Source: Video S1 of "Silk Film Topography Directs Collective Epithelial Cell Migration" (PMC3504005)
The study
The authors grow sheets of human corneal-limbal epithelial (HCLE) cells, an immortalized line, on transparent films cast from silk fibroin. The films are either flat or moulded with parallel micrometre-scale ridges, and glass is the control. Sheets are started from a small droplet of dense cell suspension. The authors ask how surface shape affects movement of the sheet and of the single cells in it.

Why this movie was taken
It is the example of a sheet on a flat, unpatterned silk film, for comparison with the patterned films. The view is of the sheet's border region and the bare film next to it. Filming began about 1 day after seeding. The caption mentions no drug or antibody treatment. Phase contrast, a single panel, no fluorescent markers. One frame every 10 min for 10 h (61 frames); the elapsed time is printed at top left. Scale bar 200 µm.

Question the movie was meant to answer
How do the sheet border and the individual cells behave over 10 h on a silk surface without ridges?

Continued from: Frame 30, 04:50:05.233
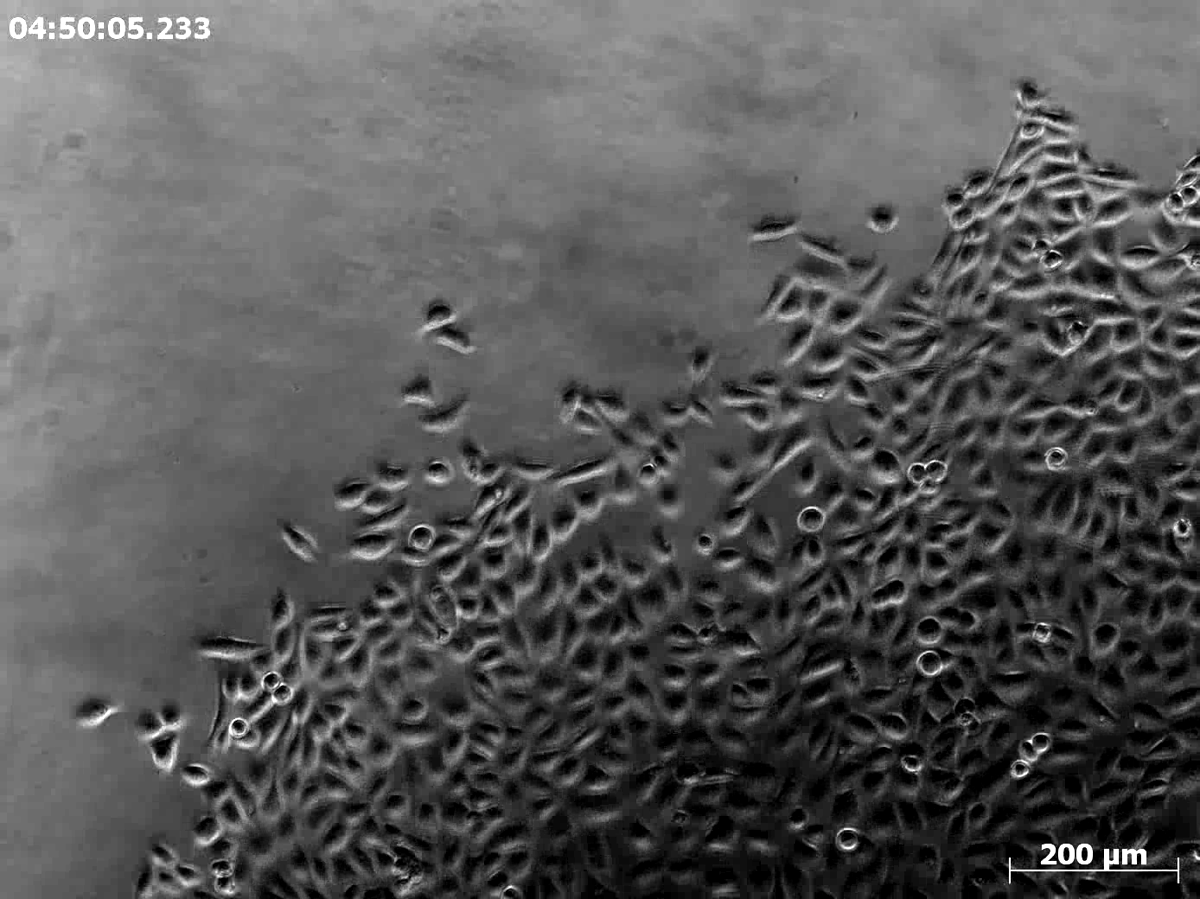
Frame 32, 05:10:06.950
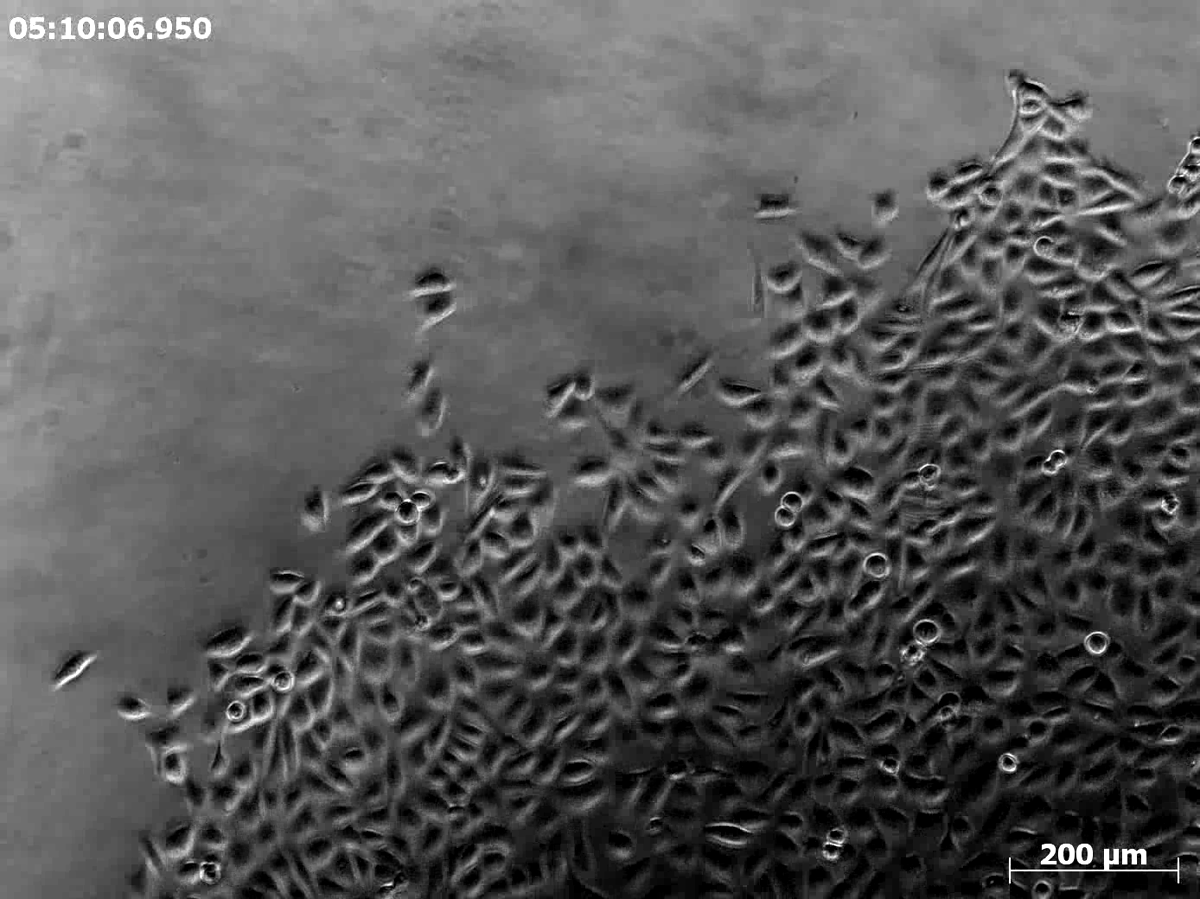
The upper lobe's lead is no longer held by a single point. Its apex forks into two diverging arms by 05:00 and gains only about 20 µm, while cells lower on its flank push out a small new bulge. Probably several border cells now compete to lead, splitting the traction, while slender flank cells still seem to carry tension behind them.

Elsewhere the border exchanges cells with the open film. At the lower flank, one free cell crawls about 55 µm outward; nearby, another rejoins the sheet as a border neighbour separates. The leading free pair stays together and gains about 35 µm; the trailing pair lines up behind it, briefly stretching back toward the sheet. Followers fill more of the middle gap.

Three interior round cells become pairs, one after at least 20 minutes of rounding. The three-cell cluster turns rough by 05:00 and leaves one small round body, consistent with two re-spreading, or with blebbing and death after abnormal mitosis.

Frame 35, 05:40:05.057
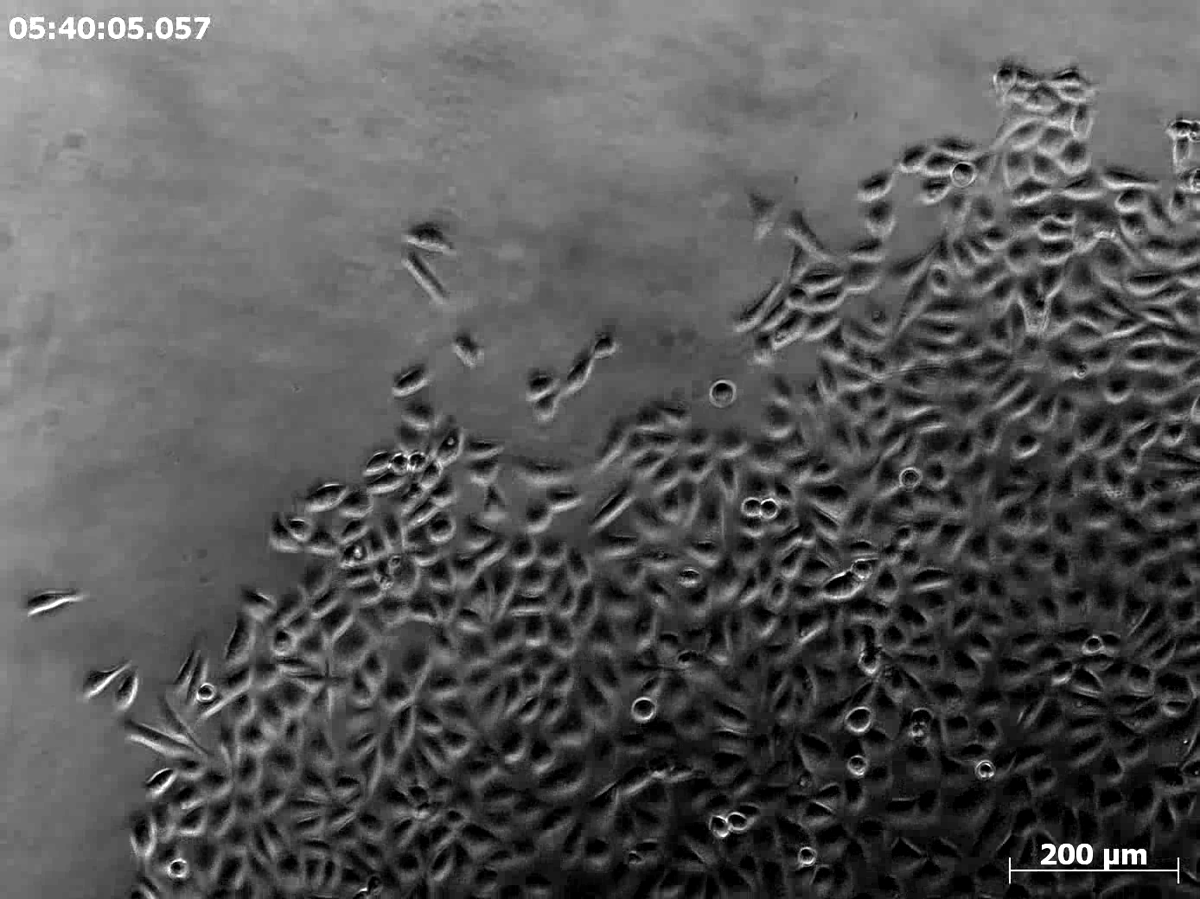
The upper lobe is now broadening instead of lengthening. Its forked tip becomes a blunt front gaining only about 10–15 µm, while the flank bulge sends a loose chain roughly 40 µm farther out and takes in a formerly free cell. This supports several border cells sharing the lead, with traction spread sideways. Followers meanwhile close much of the middle gap.

Contacts off the middle margin differ in durability. The leading free pair moves roughly 40–60 µm outward and elongates, still close together, but the trailing pair splits to about 75 µm apart. A small group nearby loses its strand to the sheet. The outermost lower-flank cell crawls about 80 µm, mostly along the margin. Free cells thus choose separate courses, whereas the packed interior flows nearly as one at about 65 µm/h, oblique to the border and toward the lower flank. Without ridges, that shared direction probably arises within the crowd.

Division continues: an interior cell rounds by 05:20 and is a pair by 05:40, whereas a margin cell rounded at the same time remains single, probably still in mitosis. Another interior pair stays round for all 30 minutes, so re-spreading is not always quick.

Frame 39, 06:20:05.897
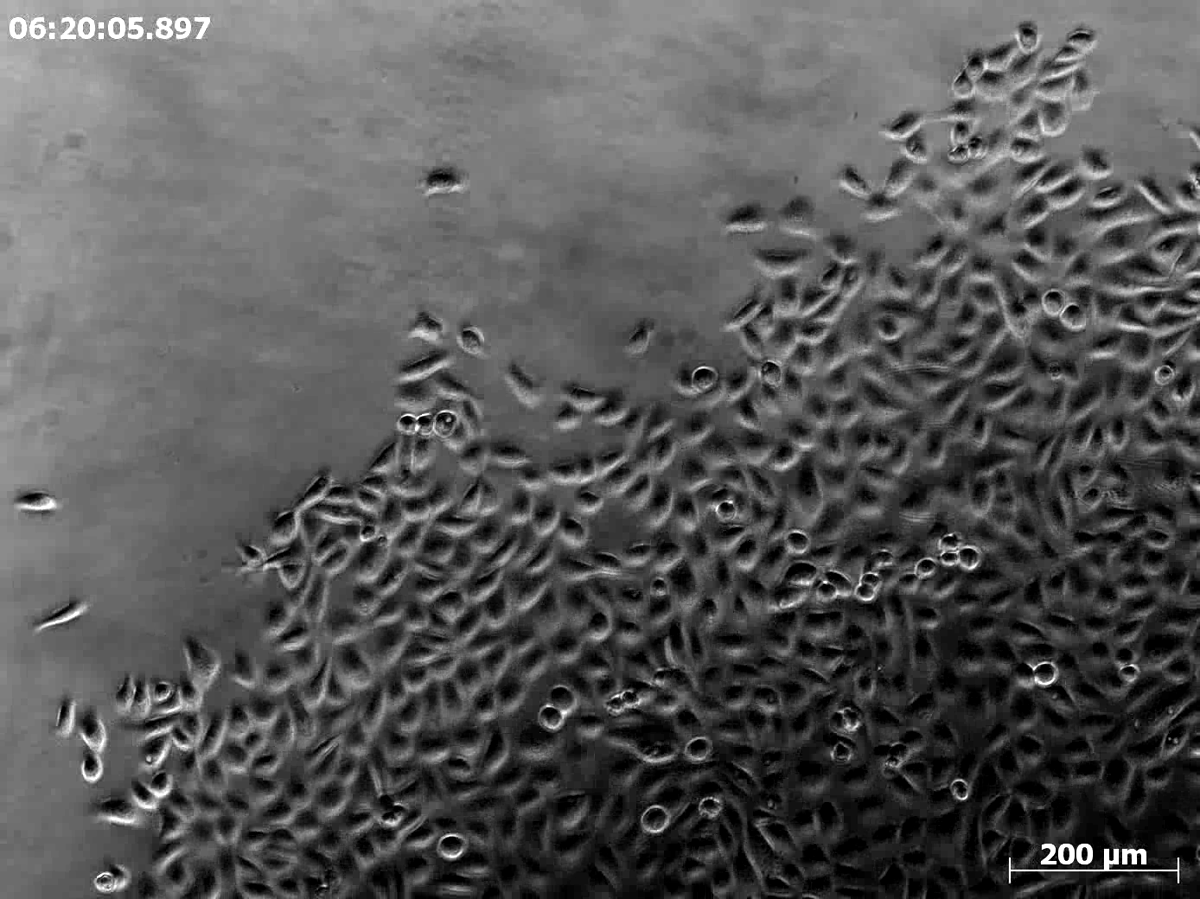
The sheet keeps invading, but its leading parts are held together more loosely. The upper lobe's front gains about 45 µm, mostly after 06:00, and gaps open among its cells, probably because leaders stretch contacts faster than followers fill in. Followers do close the middle notch, although a small gap opens just behind it by 06:10.

Contacts between free cells fail too. The long-lived leading pair splits: one cell crawls roughly 65 µm outward, while its partner turns back to the margin. A nearby group stretches, then separates after 06:00, and one cell reaches the sheet. Off the lower flank another pair parts, while the outermost cell covers about 120 µm along the margin at a steady pace, so polarity can persist without ridges.

Two interior cells divide, one by 06:00 and another by 06:20. The rounded margin cell remains single after an hour, suggesting delayed mitosis or weak attachment. A deeper row of round cells grows, perhaps mixing divisions with poorly attached cells.

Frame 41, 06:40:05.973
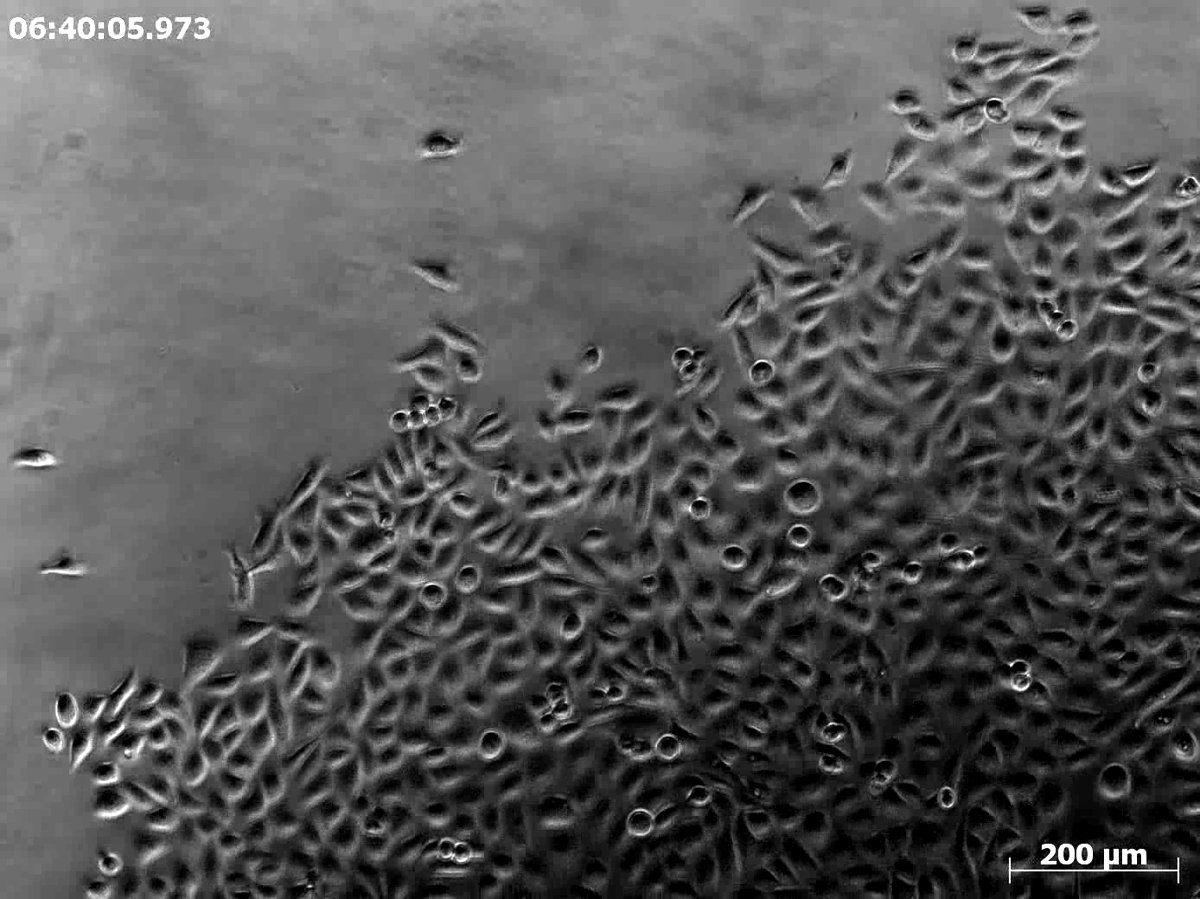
The sheet is closing ground behind its border while cells keep escaping ahead of it. Followers largely fill the small gap behind the middle notch between 06:30 and 06:40, and loosely spaced lower-flank cells gather into a compact cluster, probably through renewed contacts. By contrast, the leader's former partner, which had turned back to the middle lobe, reverses again: it leaves the tip and runs roughly 60 µm outward, behind the leader, which is still advancing steadily. One cell can thus rejoin and escape within half an hour. Two free cells in the bay converge from about 150 to 50 µm apart, while two off the lower flank travel 50–60 µm along the margin on similar courses despite the absence of ridges.

Division is prominent. The margin cell that had stayed round since 05:20 splits at last, between 06:30 and 06:40, so its long rounding was a mitosis of roughly 70 minutes. The two touching round interior cells divide in turn, one by 06:30 and the other by 06:40; they were therefore probably two mitotic cells rather than finished daughters. Several others divide too. Two unusually large cells also round up, possibly polyploid cells entering mitosis.

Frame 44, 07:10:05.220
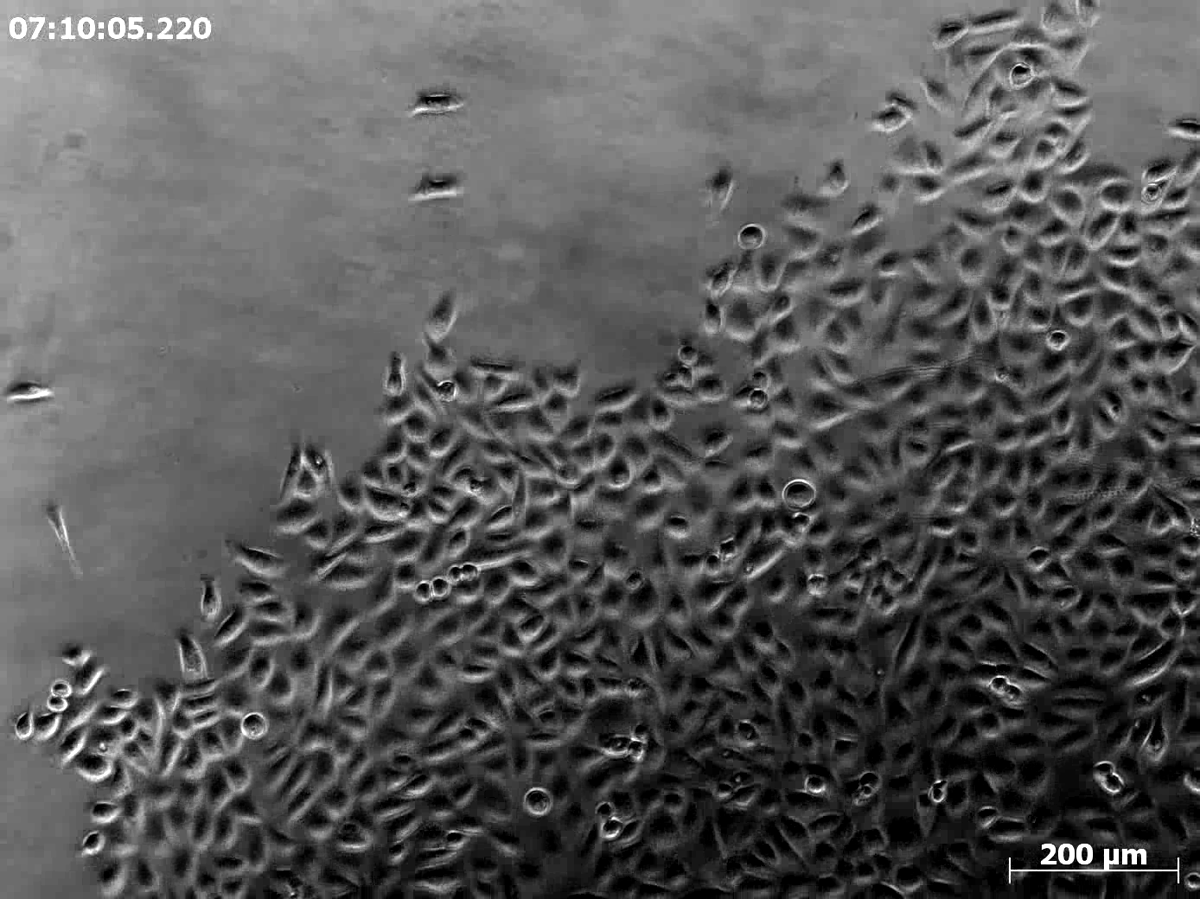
The sheet is filling in behind its middle lobe, whose tip gains little ground while the bay floor beside it advances by roughly 50 µm and takes in the two converging free cells. Followers close the larger gap behind by 07:00, although another opens beneath the upper lobe, so cohesion remains uneven. Along the lower margin, several cells that lay along the edge now point outward, probably having repolarized toward bare silk.

Ahead of the middle lobe, the second escapee travels about 100 µm against the first's 50 µm and narrows their separation. Off the lower flank, one free cell crawls about 80 µm; its companion swings around and stretches with little net progress, so their shared course was not enforced by the film.

Mitosis can finish quickly: one interior cell elongates by 06:50, is a pair by 07:00 and has re-spread by 07:10. Two neighbouring round cells wait 30 minutes, then both become pairs. One unusually large cell apparently divides in two, while the other stays round. The middle lobe's round cluster flattens by 07:00, consistent with daughters re-adhering.

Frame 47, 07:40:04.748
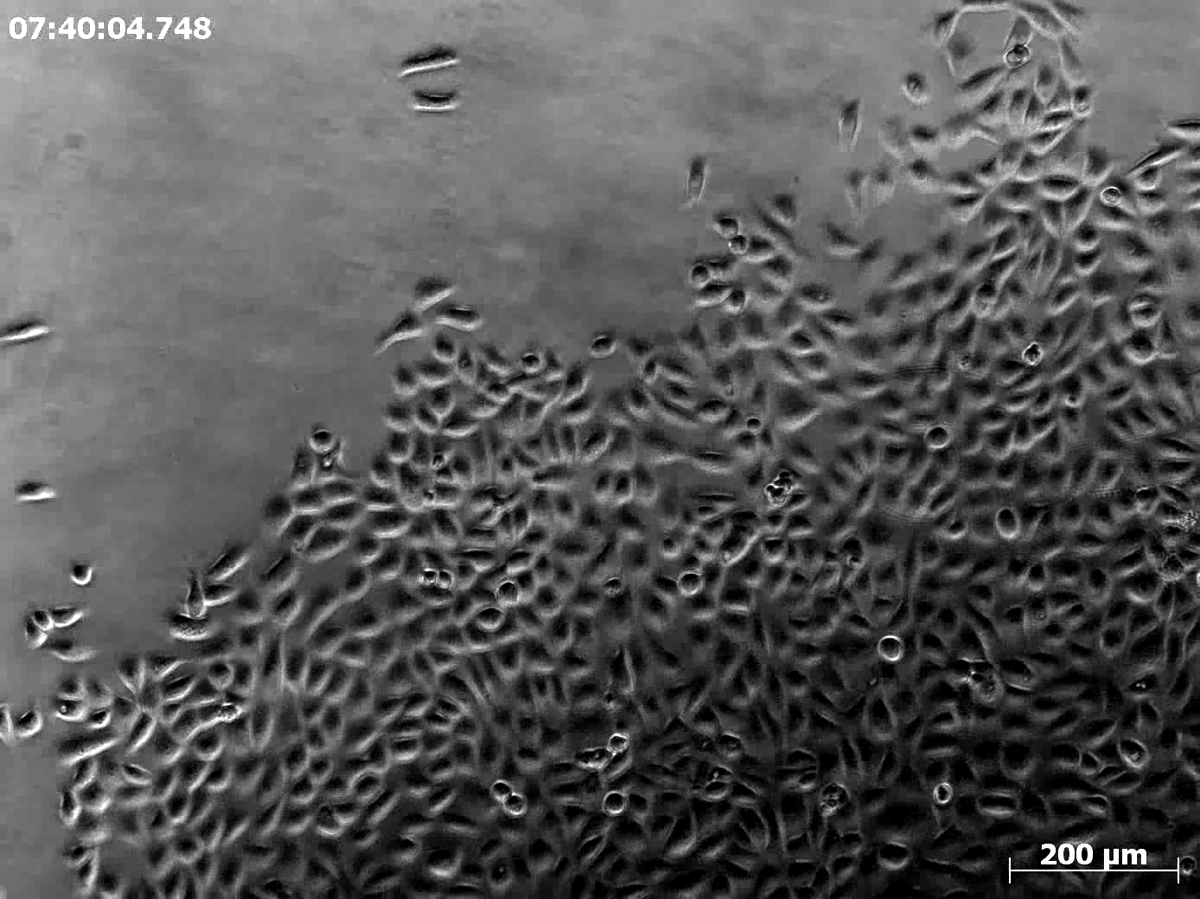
The most mobile free cells now travel broadside, with their long axes across their path, which suggests wide lamellipodia pulling them, as in keratinocytes. Ahead of the middle lobe, the second escapee again covers about 100 µm against the first's 50 µm, halving their separation. Off the lower flank, the stretched cell retracts its long process, broadens by 07:40 and gains roughly 60 µm outward, so repolarization seems to have restored its movement.

Behind them, the bay floor keeps advancing, but cohesion fails elsewhere. The upper lobe's tip opens into a gap rimmed by thin, stretched cells, and part of the lower-flank cluster separates outward, so its regrouping was temporary.

A round border cell is a pair by 07:20 and an interior one by 07:30. In the row of four daughters, two flatten while the others remain round. The remaining very large cell becomes a rough cluster from 07:20, consistent with abnormal mitosis or blebbing death.

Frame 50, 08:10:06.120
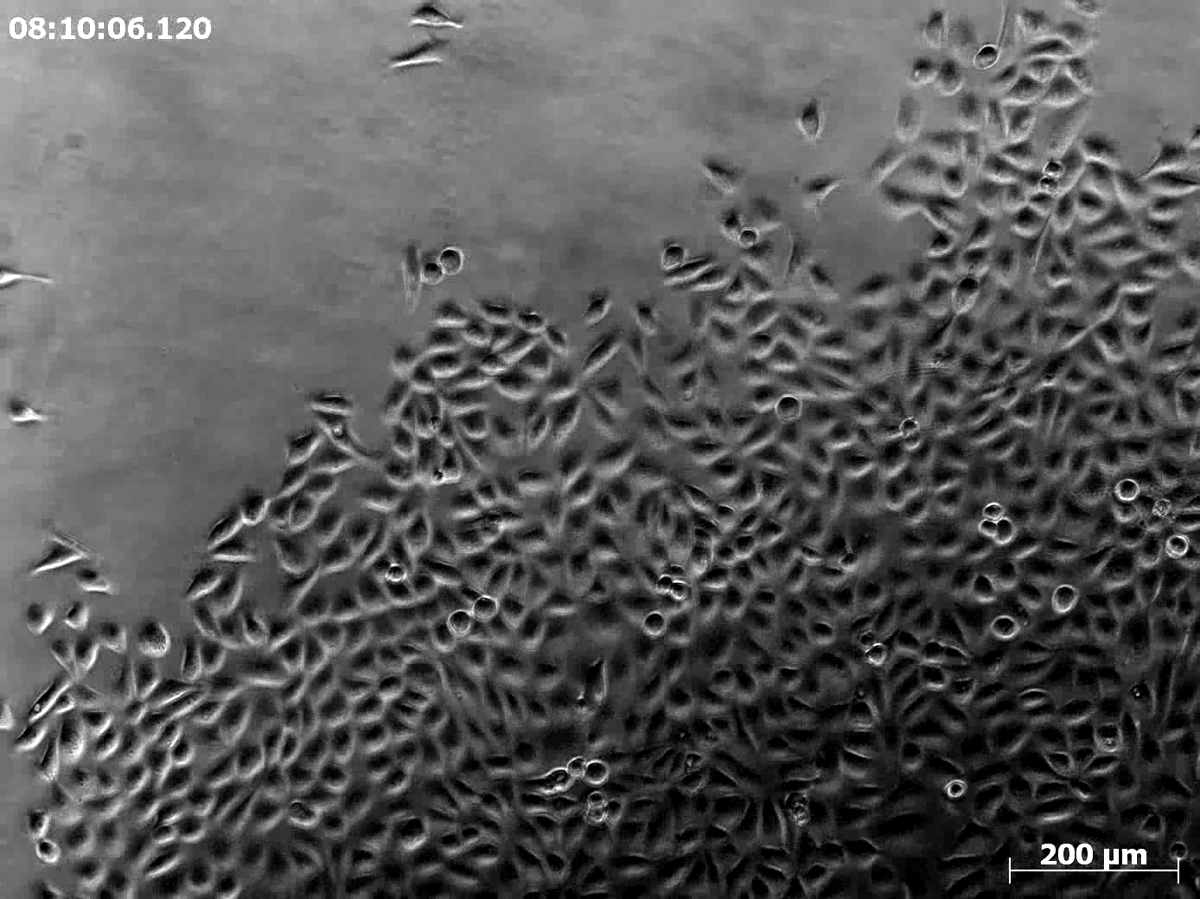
Division now feeds directly into the advancing border. A round cell on the bay floor is a pair by 07:50; by 08:00 its daughters have re-spread, and by 08:10 they have moved apart and stand at the front, so newborn cells can quickly regain adhesion and crawl. In the interior, one oval cell, single at 08:00, gives way to three touching bodies at 08:10, strengthening the earlier suggestion of multipolar mitosis. Ordinary pairs also form, but two neighbouring cells stay round throughout.

Cohesion keeps failing at the front. The middle lobe sheds its tip as three cells, two of them round and touching, perhaps a new division; behind them the lobe keeps a compact, rounded edge. The upper lobe's thin rim moves out of view by 08:00, so its fate is unknown; the cells behind stand loosely, one round with a long straight process, probably a tether or retraction fibre.

The second escapee nearly reaches the first by 07:50, then their spacing widens again, possibly through contact repulsion. Off the lower flank, two free cells crawl outward about 60 and 90 µm.

